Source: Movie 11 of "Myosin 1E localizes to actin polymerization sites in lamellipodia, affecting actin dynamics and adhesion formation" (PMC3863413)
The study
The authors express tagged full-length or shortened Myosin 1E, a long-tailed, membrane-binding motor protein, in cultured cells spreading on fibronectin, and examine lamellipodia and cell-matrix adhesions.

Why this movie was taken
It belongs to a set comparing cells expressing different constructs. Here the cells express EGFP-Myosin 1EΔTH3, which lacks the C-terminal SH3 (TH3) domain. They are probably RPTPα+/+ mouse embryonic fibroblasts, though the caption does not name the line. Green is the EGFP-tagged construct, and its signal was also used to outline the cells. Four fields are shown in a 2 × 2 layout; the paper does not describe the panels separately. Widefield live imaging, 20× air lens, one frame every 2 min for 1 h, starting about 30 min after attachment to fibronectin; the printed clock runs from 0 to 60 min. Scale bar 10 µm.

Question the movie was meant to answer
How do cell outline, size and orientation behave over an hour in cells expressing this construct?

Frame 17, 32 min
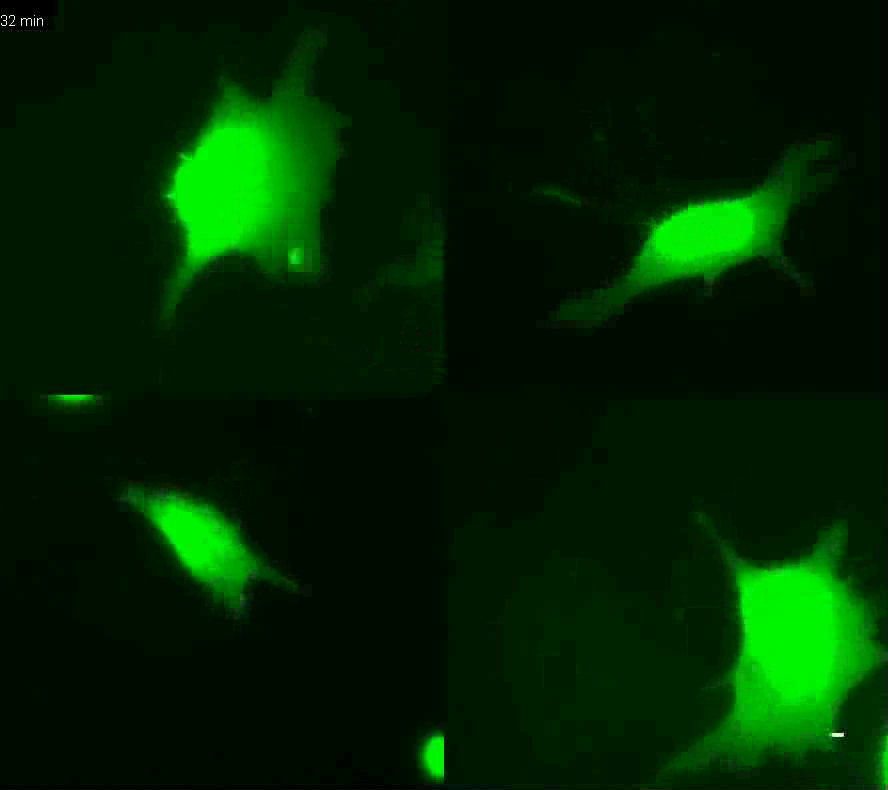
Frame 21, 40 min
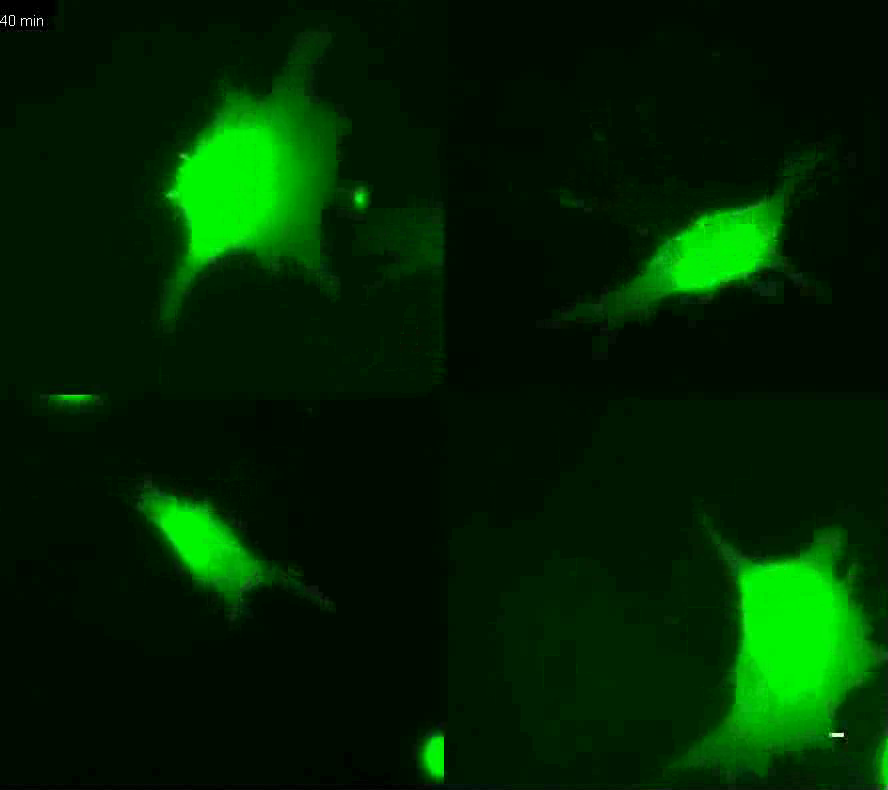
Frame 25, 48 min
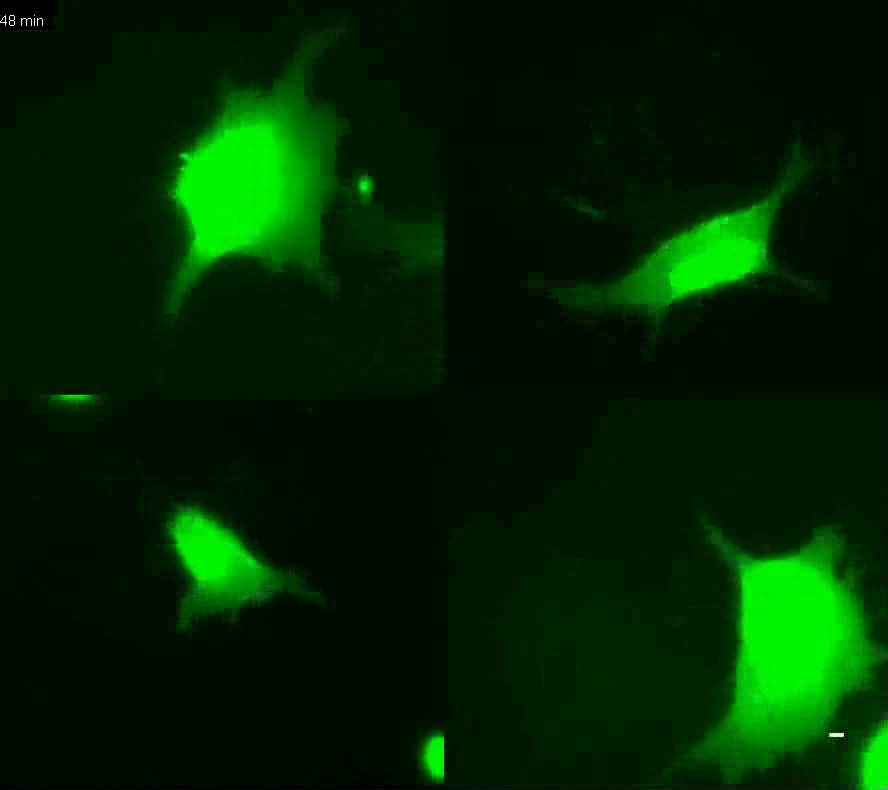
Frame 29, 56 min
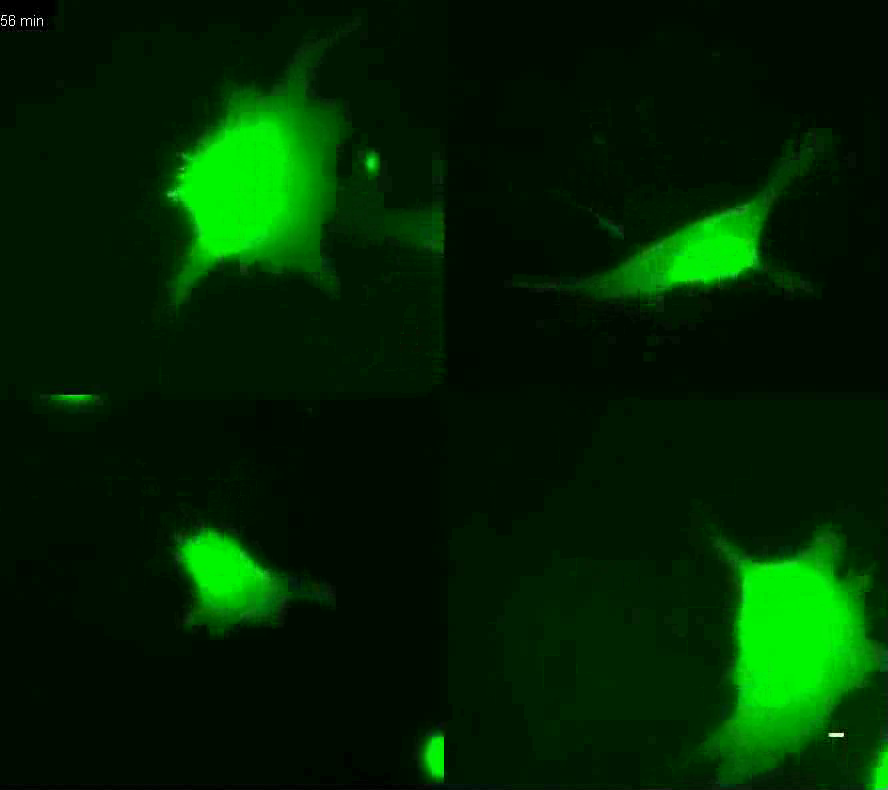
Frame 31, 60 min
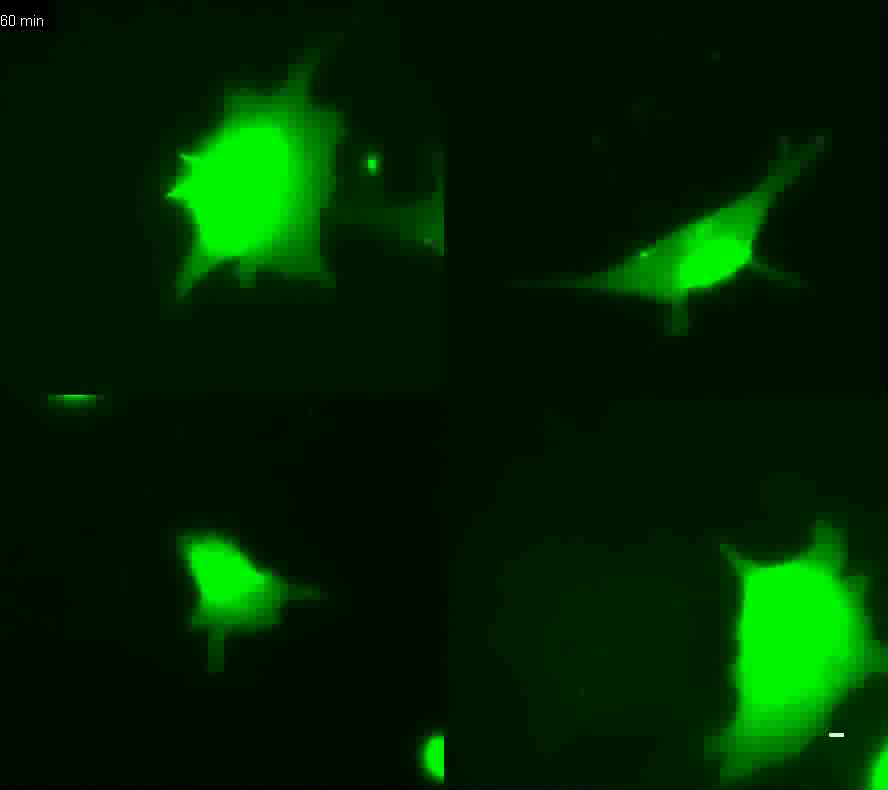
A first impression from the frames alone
A left-behind process tip travels back to the cell while staying roped to its old anchorage. Seen: the process link fades at about 30-32 min with the tip still in place. The tip then shortens toward the cell and moves faster after about 48 min, drawing out a fine strand behind it. It is close to the cell edge at 58 min. At 60 min it is gone and a bright dot sits on the cell edge further along the same line. Faint dots appear in the gap at about 36 and 42 min, as a beaded thin tether would look. Known: retraction fibres usually stay behind, break or retract from the tip. Inference: material is hauled in along a sub-resolution tether while the outer side remains anchored, so cytoplasm or membrane is recovered instead of abandoned. The final merging rests on one coarser frame.

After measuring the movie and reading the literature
A thinned cell tail pulls back in
In one cell, the bright end of a long thinned tail slid back to the cell over about half an hour, most likely ordinary tail retraction, but this heavily compressed video cannot show whether it was truly cut off or held by threads on both sides.

This is one event in one of four focal cells, not found in three comparable movies. The tests that would settle it (cutting the links, bleaching the fragment, a membrane dye) cannot be run on these data.

The cell in the top-right field has a long process on its left. Its inner part fades at about 30-32 min, leaving the bright outer end as an island, which returns to the cell. The motion is real: the island persists in frames 16-29, touches the cell in frame 30, and shows paired gain and loss of signal as it moves. It shortens from its outer end first, then moves about 54 px between frames 20 and 29, quickening from about 1.3 to 3.2 px/min. The gap grows to 83 px and then closes; the cell's own 15 px drift contributes.

The threads are less certain. The video does not redraw unchanged blocks, so about 90% of pixels are frozen between frames. The strand behind the tip stands out more sharply than any line in codec haze (6.8 against a maximum of 5.0), so I cannot call it mere haze. Yet it is not rewritten after frame 27, so nobody can see it holding the tip afterwards, and a narrow body leaving frozen traces remains possible. In front of the tip, link contrast drops from 28.7 to 4.8 in one frame near a block boundary, stays borderline to frame 22, and is lost in frames 24-28, when the tip moves fastest. True detachment is therefore unproven, as is a tether. The gap dots are block-sized, and the final dot is only plausibly the merged tip.

The best reading is ordinary tail retraction through a link at the limit of the video (about 65%). A tip roped on both sides (20%) overlaps with it, since retracting tails commonly leave fibres. A free fragment (10%) fits the lost link but not the path as well. Mechanism is inferred in every case.

The source figure for this experiment, Fig. 5, and Fig. 6, the text passages read and the supplementary text do not mention it. File numbering, the red s13 and the fluctuating cells of s12 suggest this is Movie 10, the Myosin 1E tail, not Movie 11, so no link to the TH3 deletion should be drawn. The nearest opened work shows retraction-fibre swellings that shrink in place; fibres and their vesicles are otherwise left behind. What is left as new is a single unproven example.

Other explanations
1. Remnant hauled by an inner tether while an outer fibre stays anchored. ~20%. FOR: directed motion; a strand behind it with line contrast above the haze control; borderline inner link to 42 min. AGAINST: strand pixels are not rewritten after frame 27, so anchorage is unseen; no inner link in frames 24-28; strand not visible in coarse frame 31. It overlaps with the best explanation, since a retraction fibre behind a retracting tail is ordinary.
2. Remnant fully cut off, crawling or drifting on its own. ~10%. FOR: no resolvable link in frames 24-28; the cell also moves toward it; free bodies drift in another field. AGAINST: it keeps to the old process line toward the cell.
3. Whole event a compression artefact. ~3%. AGAINST: the remnant is rewritten at new positions with paired gain and loss. Suspect parts are the break and the dots, and possibly the strand.
4. Focus change or process lifting off. ~2% alone; not testable in one widefield plane.

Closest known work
Nearest opened: PMC9950420 (passages). Swellings on retraction fibres can form and shrink back. Same: reversible swelling on a thin rear fibre. Differs: they dissipate in place and are not carried back to the cell.
PMC11473597 (passages): retraction fibres as rear membrane tethers with ~2 um migrasomes and 50-250 nm beads-on-a-string retractosomes, left behind. Differs: material is left, not returned.
PMC7842960 (passages): BepC causes fragmentation of migrating cells through failed rear detachment. Differs: pathogen effector, no return described in the passages read.
PMC6750930 (search abstract only, not opened): membrane particles pulled off and left by moving macrophages.
Left as new: at most one example of a tail end that looks detached and then returns. Tail retraction leaving fibres is established knowledge. Ten searches, of titles and abstracts only, found no such report.

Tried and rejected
Dismissing the outer strand as ordinary codec haze: rejected by my own control, since its line contrast (6.8) exceeds every haze line (max 5.0); a matched control from a narrow departing body was not run. Proving the inner link: 4.1-5.6 in frames 16-22 is borderline, 1.6-1.9 in frames 24-28 is null. Frame 31 as a clean test of the strand: zero contrast, but too coarse. Integrated intensity as a test of a closed fragment: falls then rises, not interpretable. Islands in sister movies: none accepted; one s12 candidate viewed and rejected as haze. The spot left by the upper-left process (~600,140) hardly changes after frame 16 and cannot serve as an independent stationary fragment.

